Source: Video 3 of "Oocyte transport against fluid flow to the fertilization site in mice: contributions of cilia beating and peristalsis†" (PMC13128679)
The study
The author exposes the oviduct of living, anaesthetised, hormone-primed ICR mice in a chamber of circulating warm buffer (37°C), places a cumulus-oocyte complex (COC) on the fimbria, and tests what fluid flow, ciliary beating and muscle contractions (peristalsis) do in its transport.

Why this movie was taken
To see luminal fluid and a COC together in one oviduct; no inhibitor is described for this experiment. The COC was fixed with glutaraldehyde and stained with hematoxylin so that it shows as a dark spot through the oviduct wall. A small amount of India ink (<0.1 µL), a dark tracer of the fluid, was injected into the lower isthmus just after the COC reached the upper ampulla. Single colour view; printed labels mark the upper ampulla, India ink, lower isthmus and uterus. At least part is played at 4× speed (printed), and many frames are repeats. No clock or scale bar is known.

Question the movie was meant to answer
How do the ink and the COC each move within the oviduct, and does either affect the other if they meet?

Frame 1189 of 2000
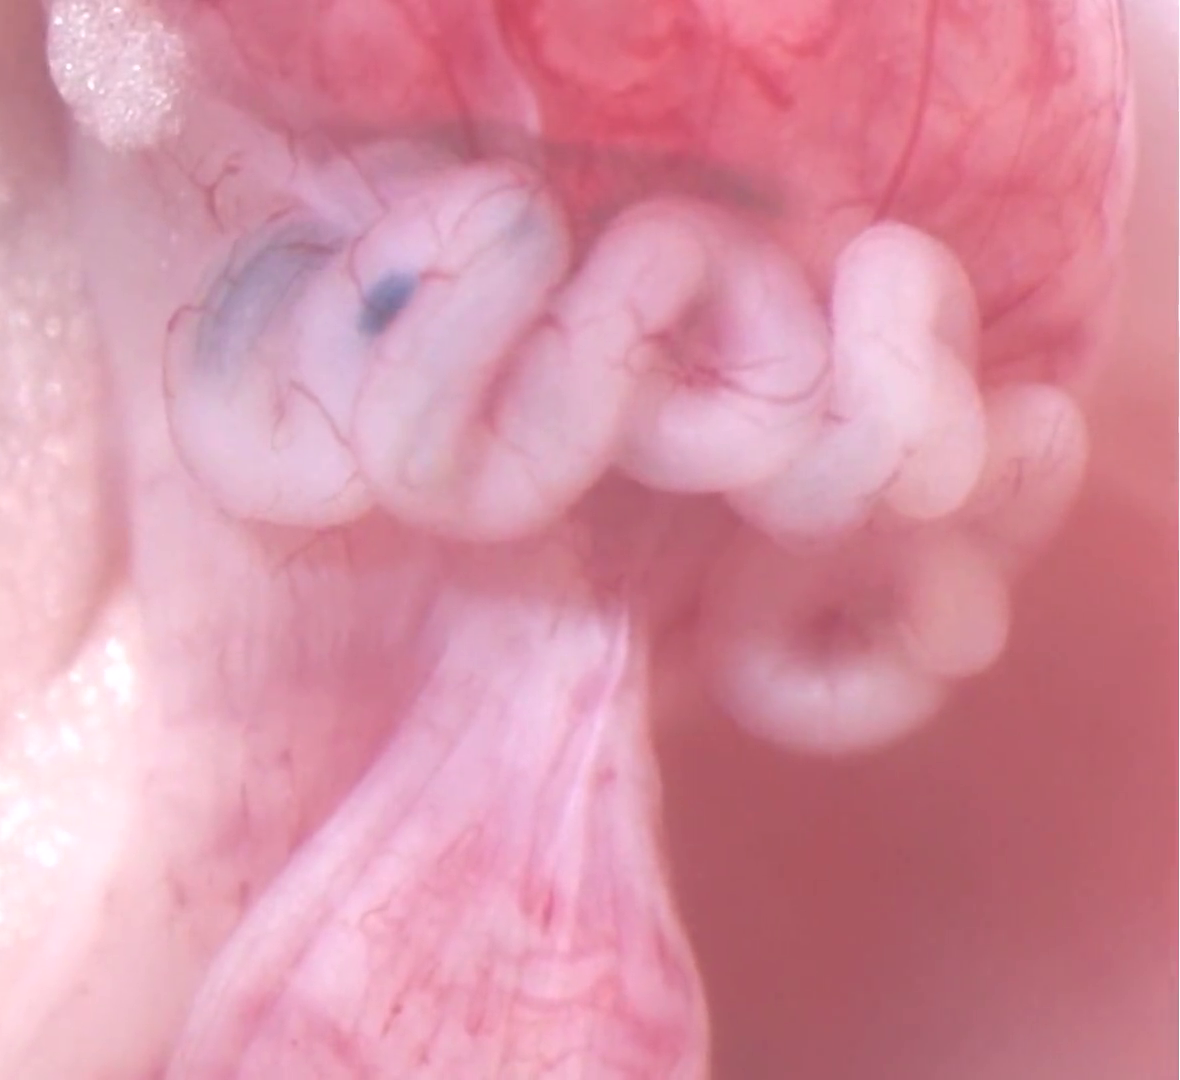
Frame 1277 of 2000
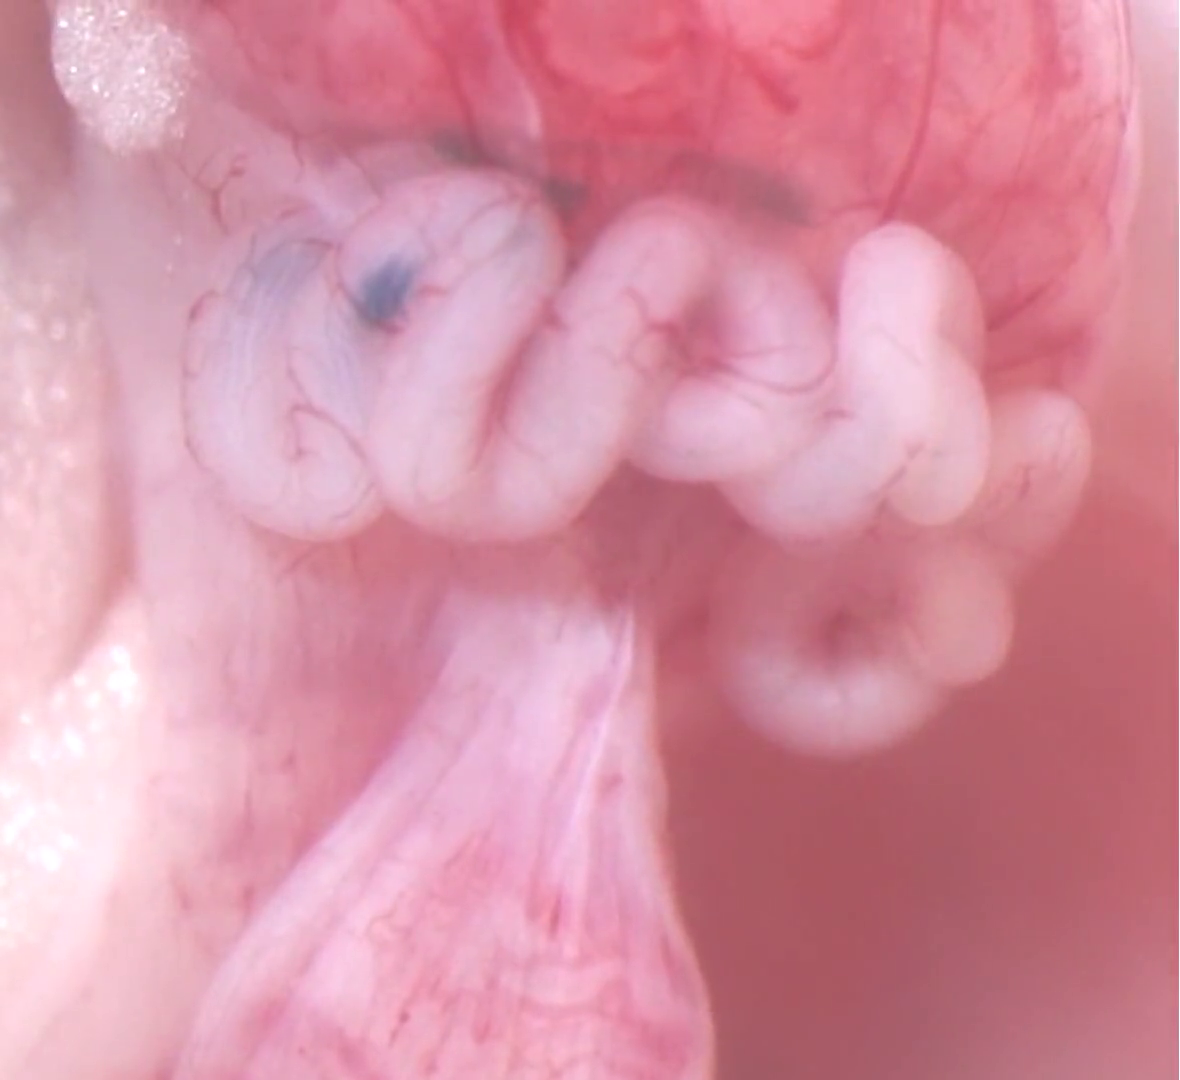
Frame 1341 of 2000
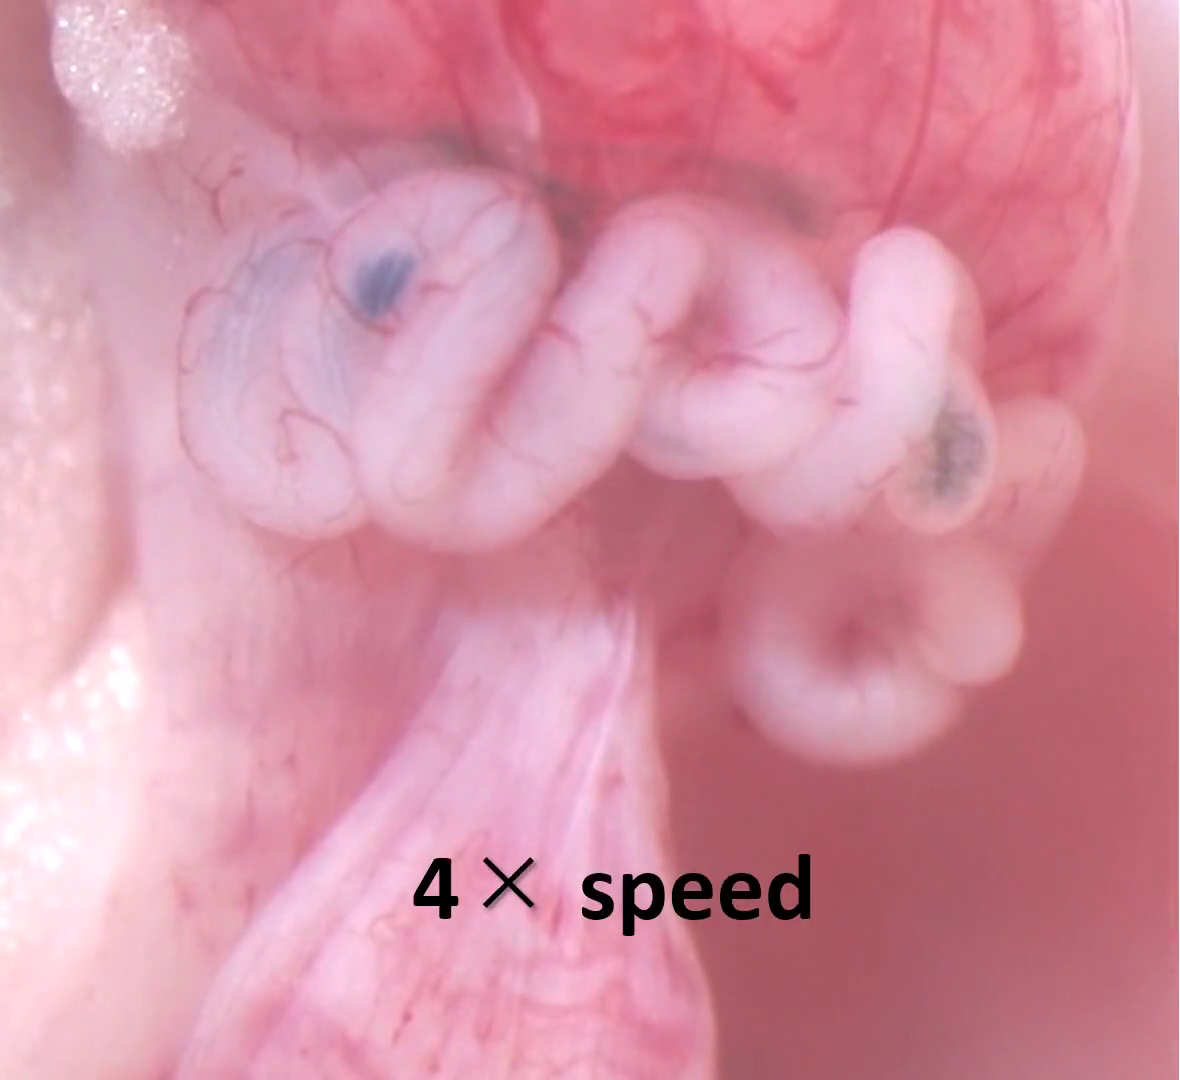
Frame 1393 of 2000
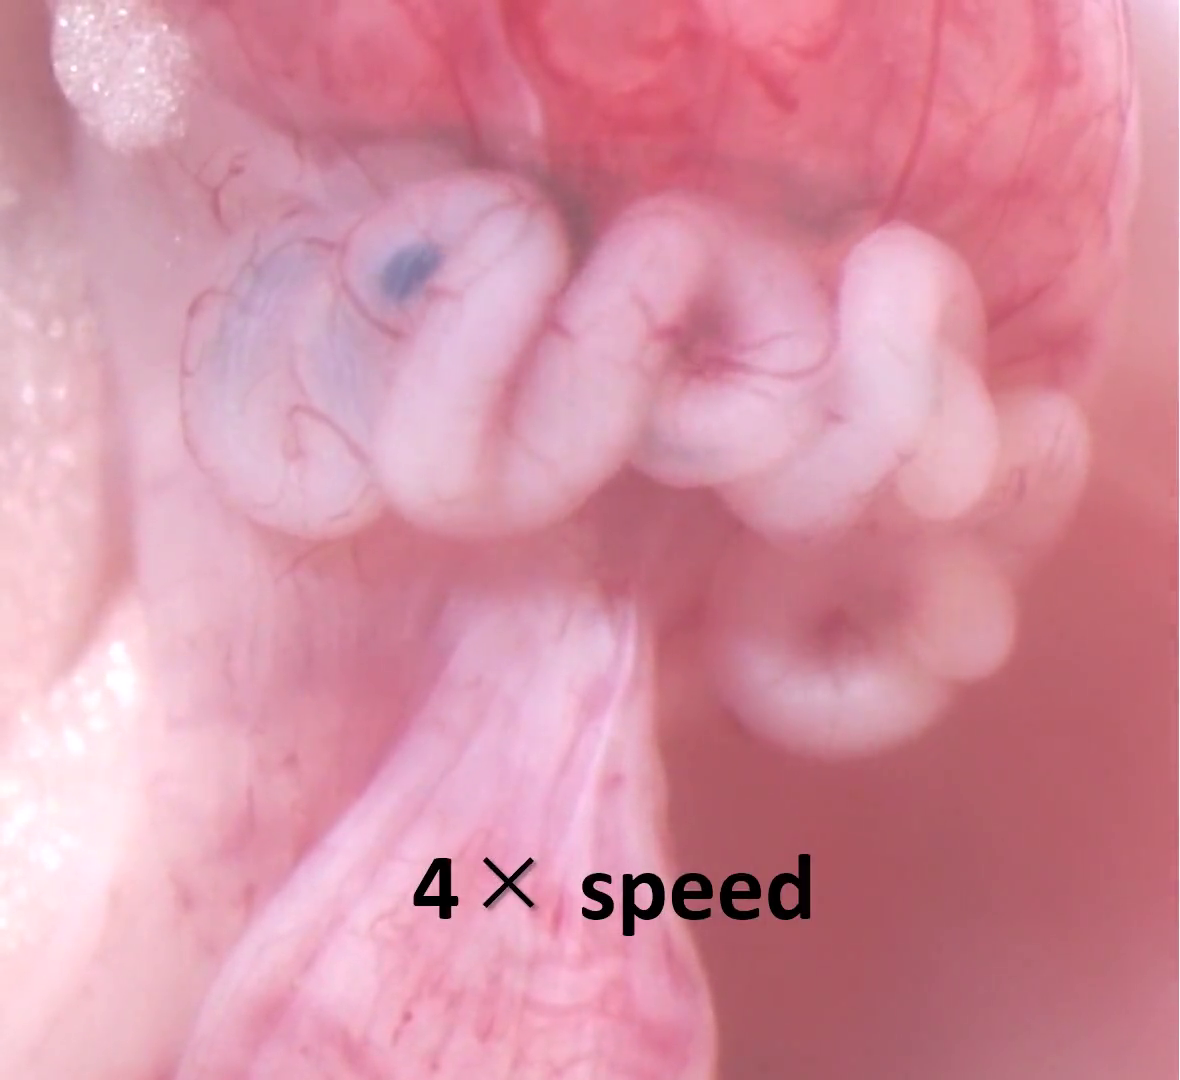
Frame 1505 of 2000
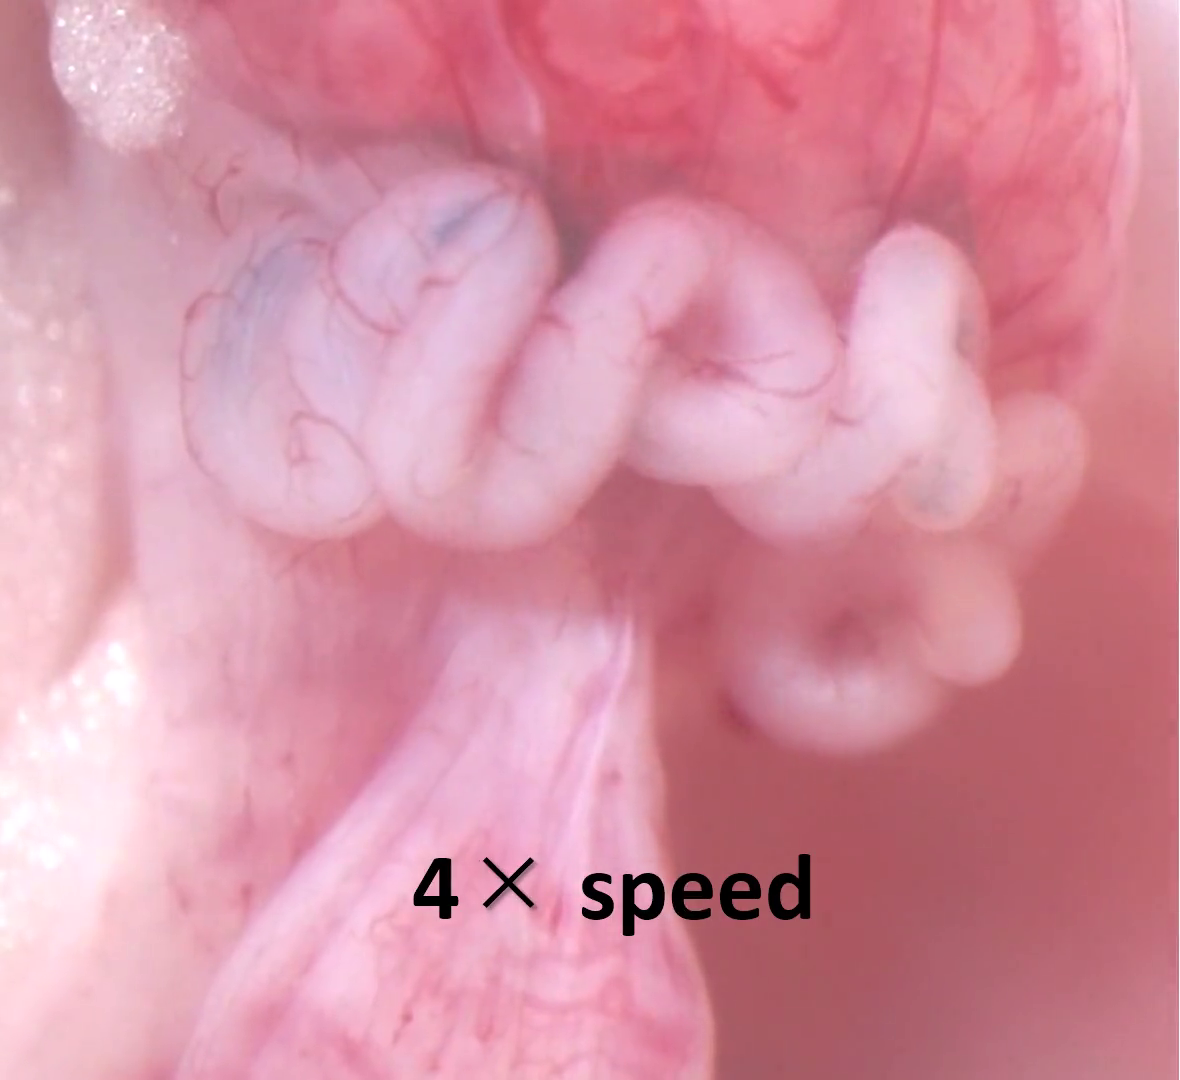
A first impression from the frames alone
Ink in the outer ampulla seems to return uterus-ward after each ovaryward wash, so the ampulla may also run a to-and-fro flow. Seen: ink gathers at the ovarian end of the outer coil while its lower part clears (about 1189-1198, 1540, 1654, 1768, 1997). In later sampled frames, lengthwise streaks again cover the coil, including its lower part (1255, 1597, 1711, 1825, 1882). No clear isthmic bolus crosses the central loop between these states, so fresh ink does not obviously explain the refilling. Inference: some of the same ink runs back along the fold clefts when muscle relaxes, or cilia on the fold surfaces carry it back. If cilia do this, it would be visible fluid evidence of the uterus-ward beat proposed to carry the COC. The notes describe only the ovaryward half of the cycle.

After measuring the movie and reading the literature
Ink flows back after ampulla contractions
In one living mouse oviduct, muscle waves push ink in the ampulla towards the ovary, but after all seven waves that could be followed, ink spread back towards the uterus within a few seconds, so the flow there is not strictly one-way.

Fluid in the mouse ampulla around ovulation is described in the source paper as flowing one way, to the ovary, while the egg complex travels against it. The first reader suspected that ink in the outermost ampullary coil comes back after each ovaryward wash. In this one oviduct it does; why it does is untested, because no ink movie with muscle or cilia blocked exists here.

Frames were registered to the coil's vessels and ink followed along its axis. Nine muscle waves sweep ink to the ovarian end. In 7 of 7 with enough film afterwards, the ink edge returns uterus-ward; the first wash is ambiguous and the last is cut. The coil refills from the ovarian end first in 5 of 7, with two unresolved. In the cycle filmed in real time, half-refilling comes at 0.8 s near the ovarian end and 1.9 s about 140 pixels lower. Enlarged frames show streaks lengthening downward between folds.

Two rivals weaken the signal without explaining it. The cleared wall is whiter, and an uninked segment also brightens, by about a quarter as much. Yet cleared red matches the coil before ink, folds remain visible, and the wall recovers at the uterine side first, the wrong order for mere unmasking. Fresh ink from the uterine side may contribute: the coil's bottom dims slightly as refilling starts, and the visible ovarian end loses only about a quarter of what the mid-coil gains. The rest must come from beyond the sampled axis or from that side.

Relaxation and elastic refilling is the best explanation, at about 65%. In 3 of 4 cycles inspected the uterus-side wall recovers its colour just before ink moves, and the return is fast, then slow or still. Coil width, however, showed no matching change. Cilia are disfavoured as main driver: ink returns at roughly 0.5-0.8 mm/s against about 0.04 mm/s for the egg complex, and three of five later plateaus stand still. Two creep on uterus-ward, so a slow ciliary part remains possible. Speeds rest on an inferred frame rate and approximate scale.

The paper reports to-and-fro ink only in the isthmus, and its stills skip the cycle. It marks a peristaltic pendulum motion of the egg complex in the ampulla, so reciprocation is foreshadowed. Net transport remains ovaryward. The finding qualifies the word 'unidirectional' for one animal; three other movies opened could not test it. Ink in the ampulla with relaxant, or with cilia blocked, would decide the cause.

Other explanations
1. Cilia carry ink back. For: direction; streaks along folds; two of five plateaus creep uterus-ward (-1.6 and -4.6 px/s, the second near COC speed). Against: the return runs ~17-22 times faster than the COC, which the paper says is cilia-driven, and three plateaus of 8.5-10.7 s stand still. Main driver ~13%; a slow ciliary part is not excluded. Untested.
2. Contracted wall only hides ink. For: the cleared state is whiter and mid-coil colour recovers with the ink. Against: the uterine side of the wall recovers first, but ink reappears ovarian end first in 5 of 7; fold striations visible in the cleared coil; cleared red equals pre-ink red. ~7% as the whole story; probably a minor part of the signal.
3. Fresh dilute ink from the uterine side. For: the bottom segment dims slightly as refill starts (0.004 at 1253 to 0.014 at 1261); weak streaks re-form in the COC limb; the ink budget needs an extra source. Against: filling order, and bottom ink far below mid-coil ink (~0.02 against 0.04-0.09). ~8% as main source; may add to it.
4. Pressure from the bursa/ovarian side: not tested, ~5%.
5. Drift, focus, breathing, repeated frames: jolts masked, vessel lines level in the kymographs, seen at both playback speeds. ~2%.

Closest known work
PMC13128679 (source; the only paper opened): same preparation; reports to-and-fro ink in the isthmus and peristaltic pendulum motion of the COC in the ampulla. Left as new: timed return of ink within the ampulla after each measurable wave, in a segment the paper calls unidirectional. Hino & Yanagimachi (the source's reference 4, known only through the source; not found by): ovaryward peristaltic efflux; whether it shows ampullary return is unchecked. Dixon et al. (reference 12, through the source only): COC movement in isolated ampulla stops without contraction. PMC4538602 (abstract opening only): in vivo ciliary mapping in mouse oviduct. PMC4031982 (abstract opening only): sperm rheotaxis in microfluidic devices, not ampullary reflux. Titles and openings from eight searches showed no report of ampullary ink reflux, but key older papers are outside the collection.

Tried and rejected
- First registration call failed on a software argument; replaced in a check. Registration before ~580 is poor (printed arrows in the window), so the first wash is qualitative.
- Red/blue ratio as ink measure: dominated by COC and blanching; red absorbance used instead.
- Coil width by patch tracking: inner border shifts ~30-40 px as the wave arrives, no clear change during refill; some patches match poorly.
- COC pendulum in step with ink: too noisy beside ink; no claim.
- Closed ink budget: visible total 12.1 -> 3.9 -> 7.5, not conserved on the sampled axis.
- Slope of the 1657- cycle (75 px/s) dropped as its half-rise times are not in order.
- Video 5 as cilia-blocked control: ink too faint.

